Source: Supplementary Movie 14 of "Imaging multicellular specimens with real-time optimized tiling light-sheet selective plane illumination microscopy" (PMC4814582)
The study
The authors build a light-sheet microscope that tiles a small, thin light sheet across the field and can change the sheet during imaging. They test it on live C. elegans and zebrafish embryos.

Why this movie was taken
It tests switching between a fast, lower-resolution mode (two tiles) and a slower, higher-resolution mode (seven tiles). A live zebrafish embryo, about 15 h post fertilisation, is imaged in the tailbud at 20 °C, in its chorion and in agarose. Mosaically labelled mesodermal cells express membrane-targeted Cherry from an ntla promoter fragment; the caption refers to two cells. The single membrane channel is shown in dark red to yellow. Left panels: volume renderings from two directions. Upper right: lateral maximum projection; lower right: axial maximum projection. "High Resolution" labels the slower mode. The text gives about 9 s per fast volume and one high-resolution volume per minute; the printed clock runs from 0 to 2373 s (stacks 0 to 120), so rely on the clock. Scale bar length not stated.

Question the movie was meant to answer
What do the shape, surface and position of these cells do over time, and what does each imaging mode show?

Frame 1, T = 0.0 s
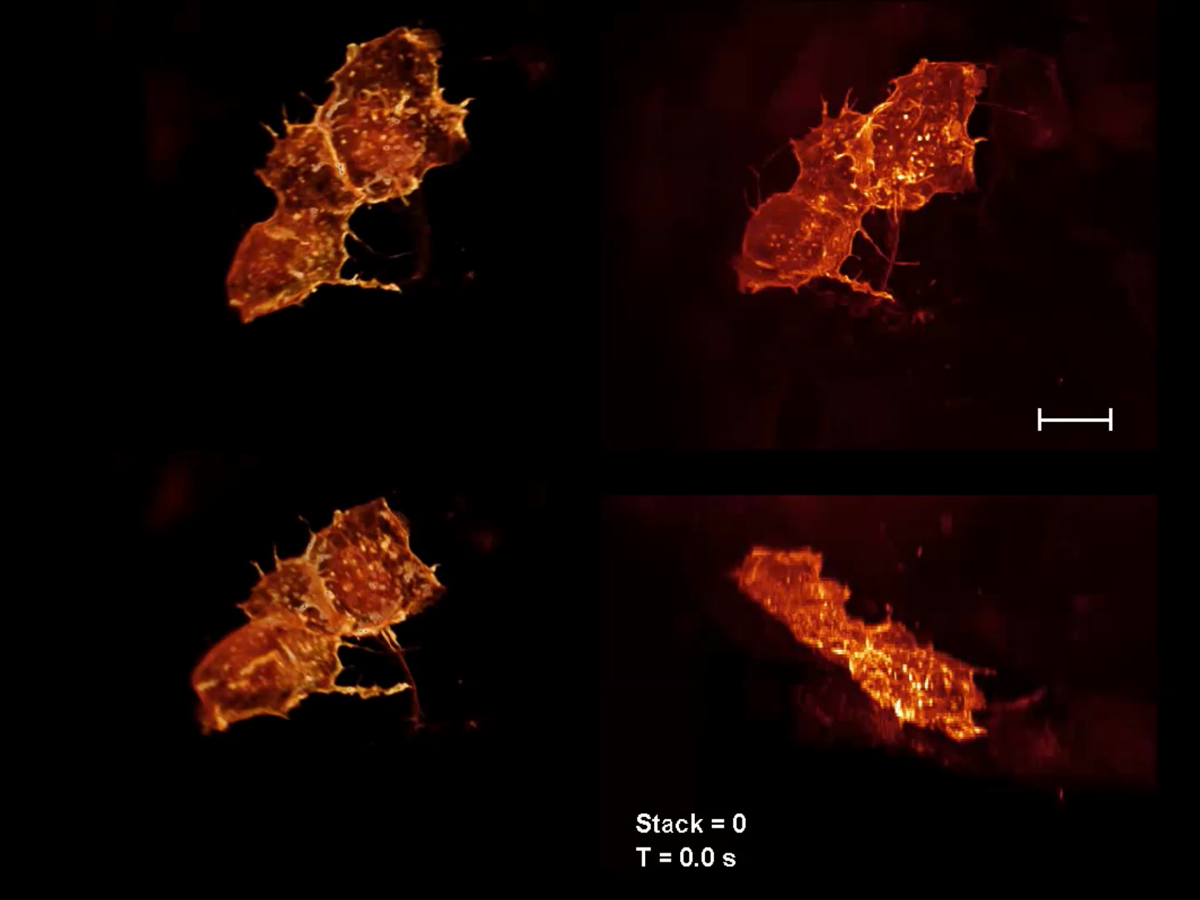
The tailbud is the growing posterior end of the zebrafish embryo, where mesodermal progenitors feed cells into the extending body. From other work, Ntla, the zebrafish Brachyury, helps maintain these progenitors and specify notochord, and tailbud cells rearrange by changing shape and gripping neighbours and matrix with actin-driven protrusions. Here membrane-Cherry under an ntla promoter fragment outlines a few mesodermal cells strongly; dimmer profiles beside the pair, including a fine dim fibre that dips below it, show weakly labelled neighbours, and the remaining dark space is probably packed with unlabelled tissue. The experiment asks how these cells change surface, shape and position, and how much each imaging mode captures.

At the start the labelled cells form a cohesive chain, running obliquely through depth in the axial projection. A bright seam crosses the group, as expected where two labelled membranes are apposed. The caption counts two cells, but the chain has about three lobes, so I cannot assign each lobe to a cell. Short filopodia-like spikes stud the free edges, while a thick, beaded process from one end and a thin one from the waist reach out on the same side and cross the dim fibre; whether any of them touch is unclear. The bright puncta could be endocytic vesicles, or membrane folds and small protrusions seen end-on. One frame cannot show whether the cells are migrating; this one lacks the "High Resolution" label, so it is presumably a fast volume.

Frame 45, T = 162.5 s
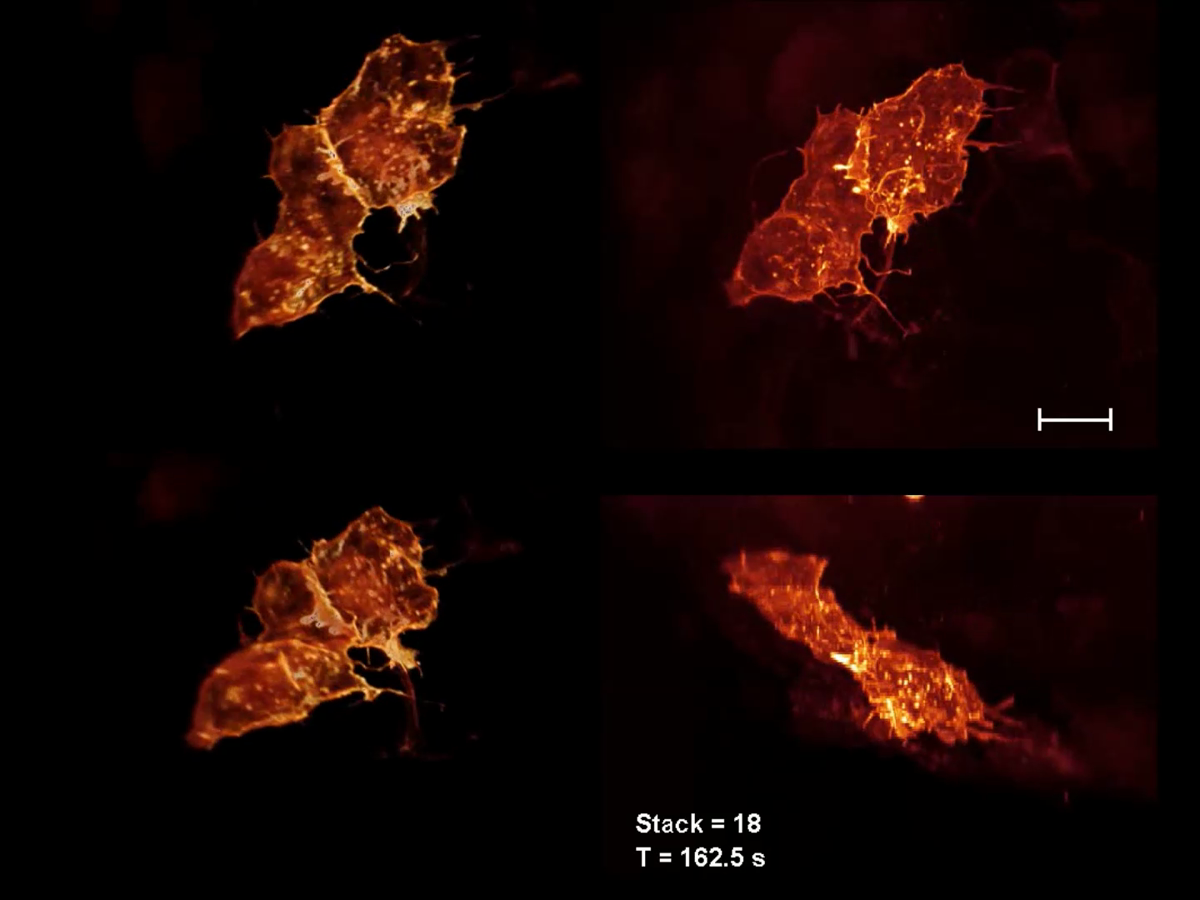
The two cells hold their contact and overall position while remodelling their surfaces within tens of seconds, so they are probing rather than travelling. The upper cell builds a ruffled, sheet-like protrusion at its corner beside the seam; it is visible by about 54 s and persists. Membrane signal along the seam also becomes brighter and more folded, probably because one cell's ruffles overlap its neighbour. Meanwhile the long beaded process of the lower cell thickens, and from about 100 s draws its bulk back toward the cell while a fine straight spike is left reaching about as far as before. The thin process from the waist persists beside it. The lower cell's far tip draws out into a spike and partly pulls back, and several fine filopodia now project from the upper cell's outer edge toward a dim neighbour.

This speed fits local actin assembly and retraction, though actin is not labelled. The persistent seam, with no equally clear boundary at the waist below it, suggests that the middle and lower lobes belong to one constricted cell, which would match the caption's two cells.

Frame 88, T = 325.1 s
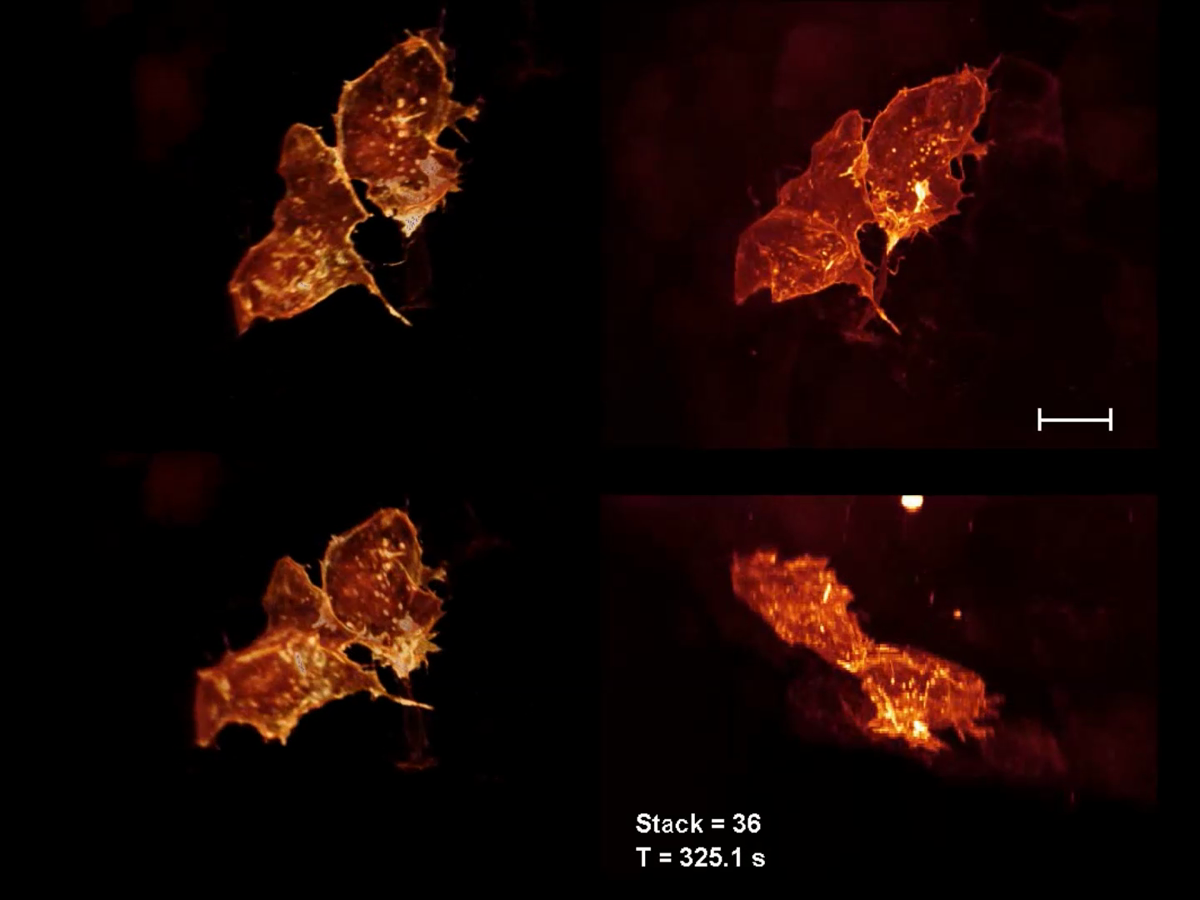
The two cells begin to come apart along the lower half of their contact while each concentrates its protrusive activity elsewhere. A slit opens in the seam by about 253 s and is a clear oval gap by about 271 s in the rendering; the lateral projection still hides it because the upper cell's ruffles overlap it. The upper half of the seam holds as a narrow boundary. A notch also opens where the lower cell's upper lobe tapers away from its neighbour, and the axial projection narrows to a waist at the junction. This is partial loss of contact as ruffles withdraw, although reduced adhesion is only inferred; they have not separated.

The upper cell keeps its corner ruffle, now among its brightest membrane, probably because the sheet is folded. Along its outer edge, slender filopodia give way to short, broader, scalloped projections. The lower cell thickens the fine spike left by its earlier process and sets it on a widening triangular base by about 190 s; it persists to the end. That stability suggests an anchored, perhaps tension-bearing process, but no attachment partner can be identified. Its far tip blunts late in the interval. Neither cell body travels appreciably.

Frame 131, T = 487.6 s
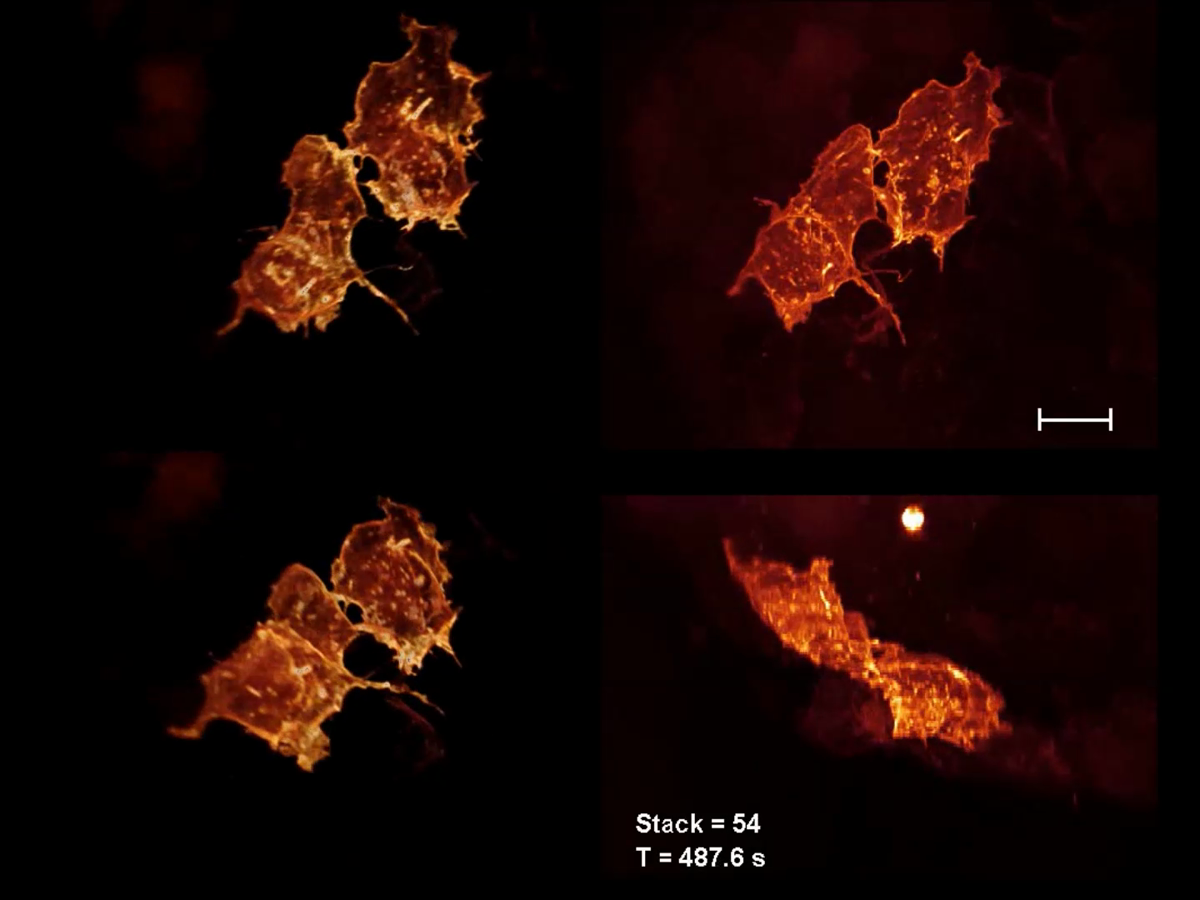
The two cells are dismantling much of their shared contact, extending the gap that opened along its lower half. The gap rounds out and becomes visible in the lateral projection too by about 370 s, until only narrow membrane bridges join the cells: a bundle near the tip of the lower cell's upper lobe and a single strand midway down. Bridges beside widening gaps suggest that a few adhesion sites hold while the membrane between them retracts. Cadherin clusters are plausible anchors, though neither they nor tension is labelled.

Meanwhile, the cells extend at opposite ends of the pair. The upper cell's outer tip starts as a fine filopodium and broadens into a blunt, spiky protrusion, as its bright corner ruffle fades. The lower cell draws its far corner into a tapered process, most evident at the end. Opposing pull could help open the seam, but independent remodelling would look similar.

The lower cell's long spike persists, with a fine side branch. A rounded outline now encloses its lower lobe in the lateral projection, which makes my single-cell assignment less secure: it could be the edge of the thick cell body, a fold, or a cell boundary.

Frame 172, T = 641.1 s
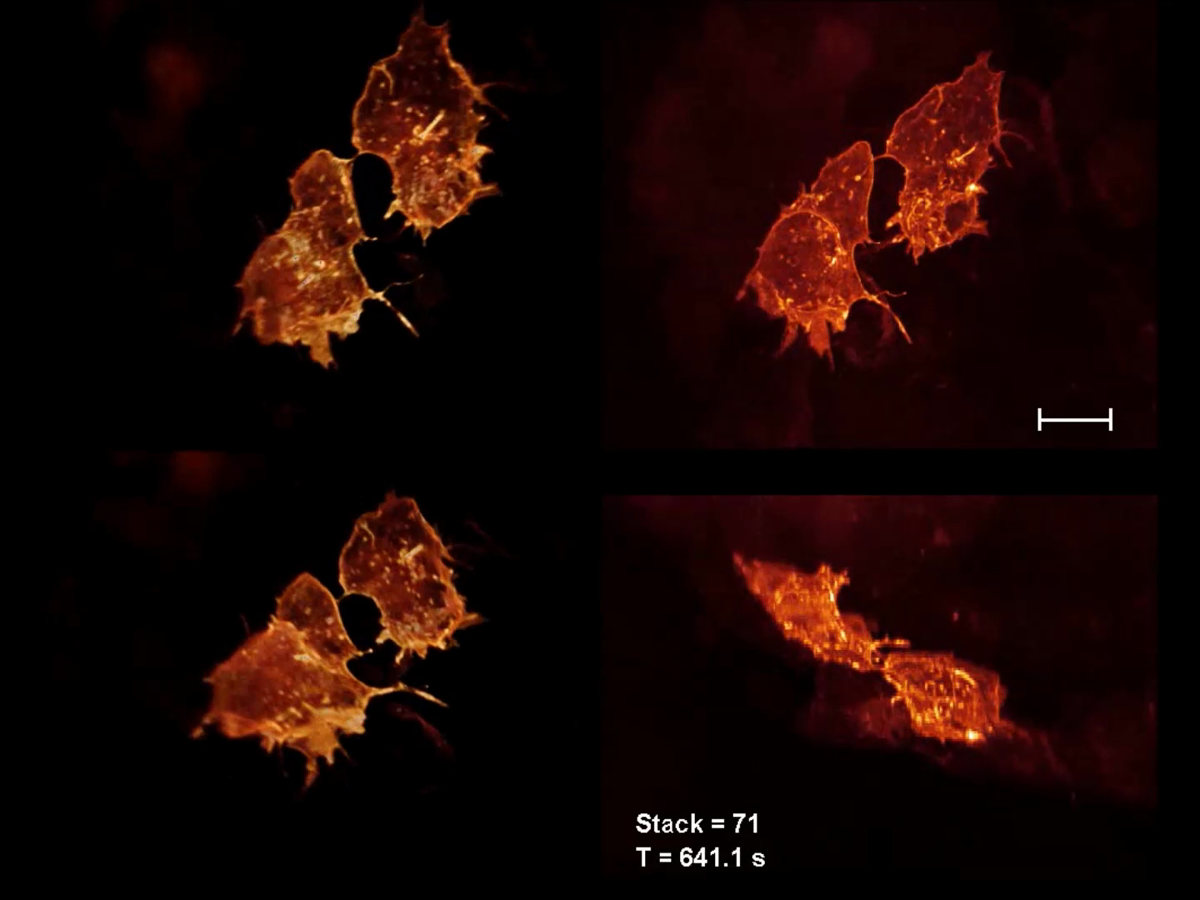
The two cells lose all but one thin membrane tether, at the upper end of the old contact. The strand across the middle of the gap parts between about 505 and 515 s, leaving a short spike on the upper cell that then shrinks, so the hole becomes one tall gap. A much finer strand at the gap's lower end lasts until about 623 s; by 641 s only short stubs face each other there. The lower cell's edge beside the gap is smooth and nearly straight, and the upper cell's edge is smooth and concave near the tether, which suggests cortical or tether tension after adhesion is lost. The upper cell's lower half instead crumples into tangled ridges, probably collapsed ruffle. A residual cadherin-rich site could hold the tether, but its cell of origin cannot be told.

The lower cell also shifts its protrusive activity. Its tapered far corner shortens, while its lower margin grows a cluster of broad spikes, so the corner was transient exploration, not a lasting leading edge. This weakens the idea that sustained opposing pull opened the seam. The upper cell's blunt outer tip becomes more tapered. The lower cell's long spike persists but does not join its labelled neighbour. The rounded outline still encloses the lower lobe, so overlapping cells remain possible.

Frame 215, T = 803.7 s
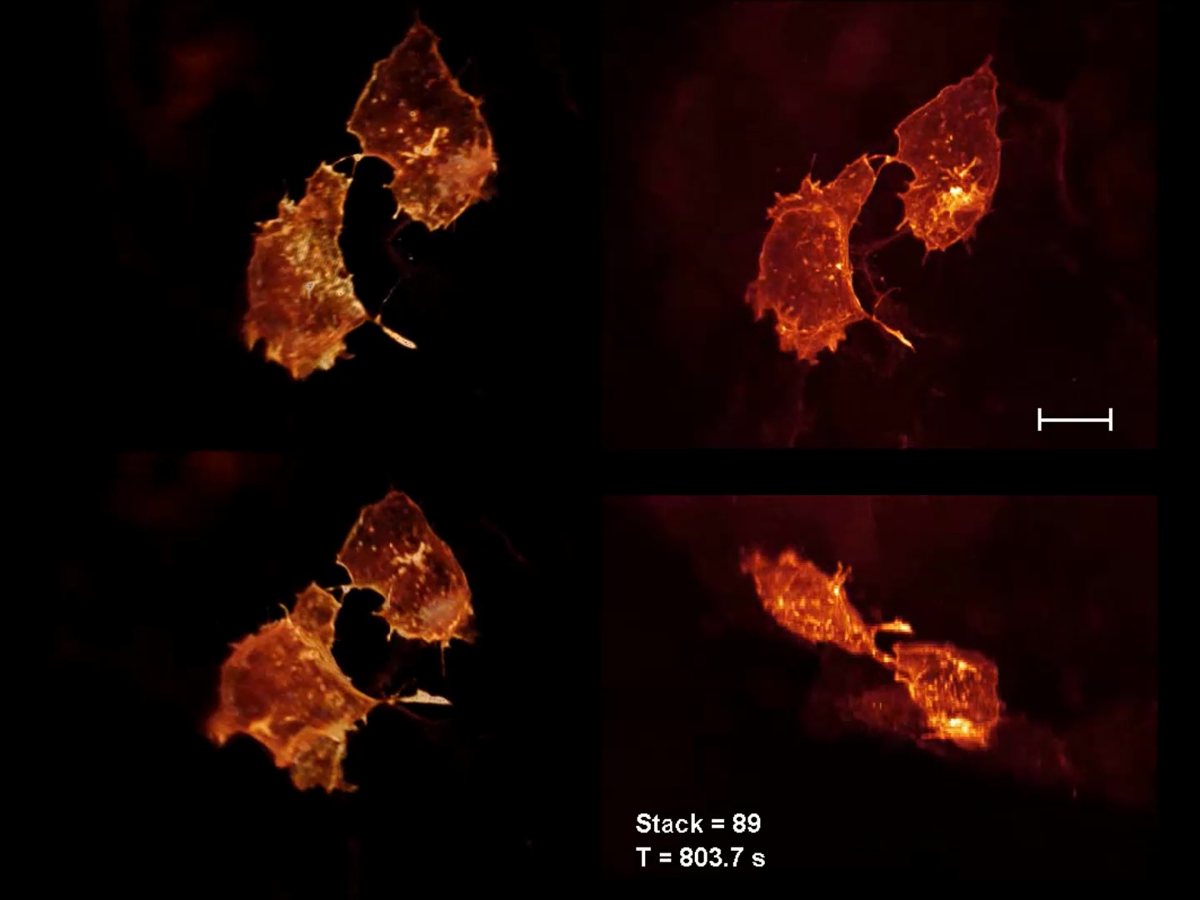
The two cells stall at the last step of separation: the tether at the upper end of their old contact holds for the whole interval while the gap beneath it widens. The upper cell's edge is drawn into a cusp at the tether, and the lower cell's upper lobe narrows toward it, as expected if the remaining attachment bears tension. By the end the tether is longer and appears forked, with two strands from the lower cell meeting a bright node beside the upper cell.

The upper cell also changes its activity. Spikes along its outer edge shorten until that margin is nearly smooth, while a bright patch grows near its lower end from about 750 s. The axial projection places this patch at one face of the cell, suggesting ruffled or folded membrane, perhaps taken up from retracting spikes.

The lower cell replaces its marginal spikes with a broader lobe. Its long process widens at the tip into a flattened paddle on a thin neck, perhaps spreading on unlabelled matrix or a neighbour.

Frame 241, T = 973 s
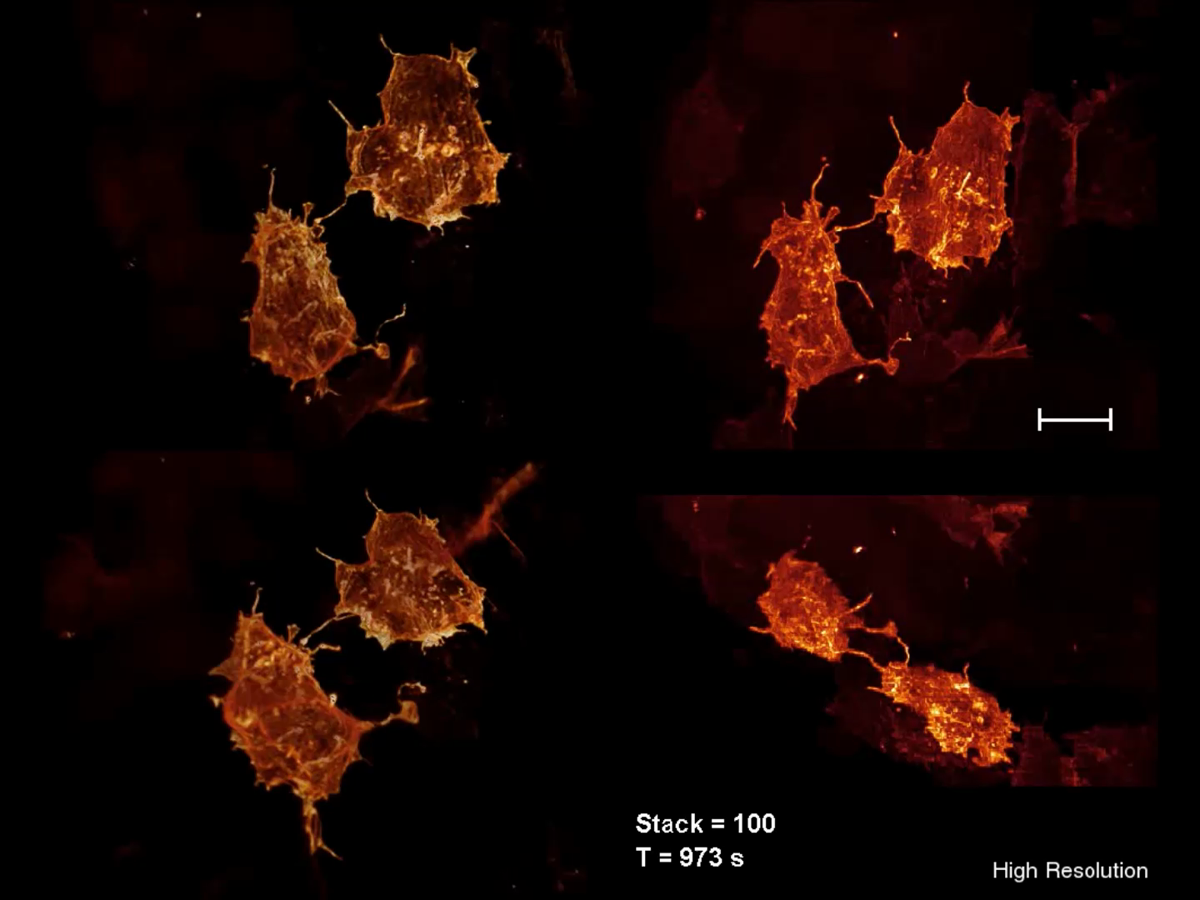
The two cells remain linked but pull back further from their old contact. Until 894 s the lower cell's upper lobe shortens into a broad, spiky end while the connection to its neighbour becomes thinner, consistent with cortical retraction around a surviving attachment. At 973 s a slender thread spans the gap and the cell bodies lie farther apart; it may be the same tether stretched, or a newly touching filopodium, because the 79 s before this frame were not sampled.

The lower cell's marginal lobe first spreads as a ruffled sheet, then is replaced by a tapered process. Its long spike's paddle shrinks to a small swelling and ends as a hooked, knobbed tip, so any spreading on a substrate was brief. The upper cell's pointed outer end becomes broad, and its bright patch no longer stands out.

Many fine filopodia and surface ridges now appear on both cells, but the high-resolution mode probably reveals structures the fast mode blurred. It also shows the faint neighbours more clearly, including a dim cell lying below the gap.

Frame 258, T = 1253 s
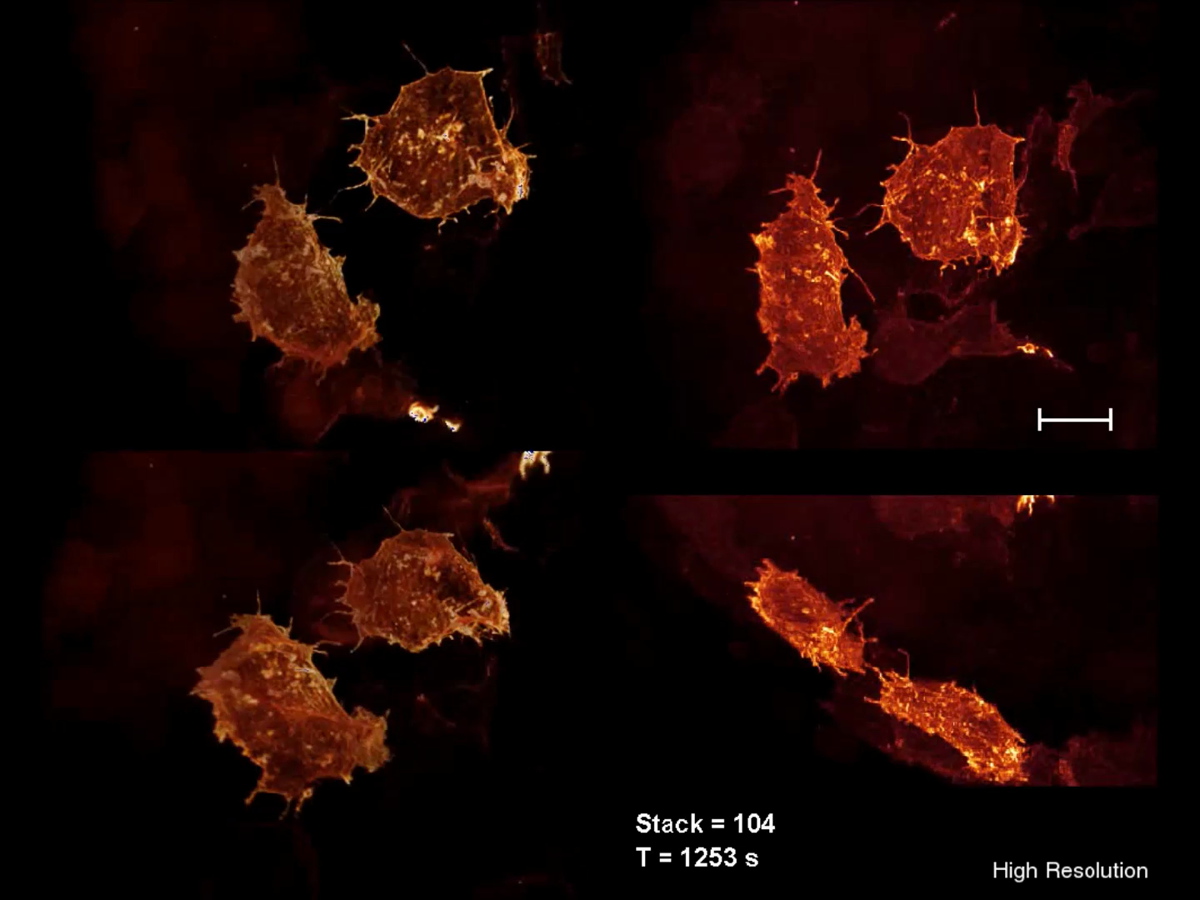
The two cells stretch their last link until it breaks or becomes too thin to see. A slender thread still spans the gap at 1043, 1113 and 1183 s, when the cell bodies are farthest apart. By 1253 s a thread from the upper cell and a short filopodium from the lower cell point along one line but end a short distance apart, with signal between them barely above background. At one volume per 70 s, the movie cannot show whether the thread snapped, retracted or merely thinned. The bodies already lie slightly closer at 1253 s than at 1183 s.

The lower cell also shortens its long hooked spike from 1043 s, while a ruffled lobe spreads from its base; the spike is gone by 1253 s. It was therefore not a lasting anchor, and its membrane may have been reused. On the opposite side, a long straight filopodium is clear from 1043 s and gone by 1253 s, while the tapered marginal process shortens into small spikes. The ridge between its lobes shifts and fades into one continuous surface, favouring a fold within a single cell.

The upper cell loses its notch and rounds up, as expected if cortical tension dominates, while ruffles gather at its lower outer corner. Neither cell body migrates far. Very bright fragments near a faintly labelled cell, at the edge of the imaged volume, appear at 1253 s; their origin is unclear.

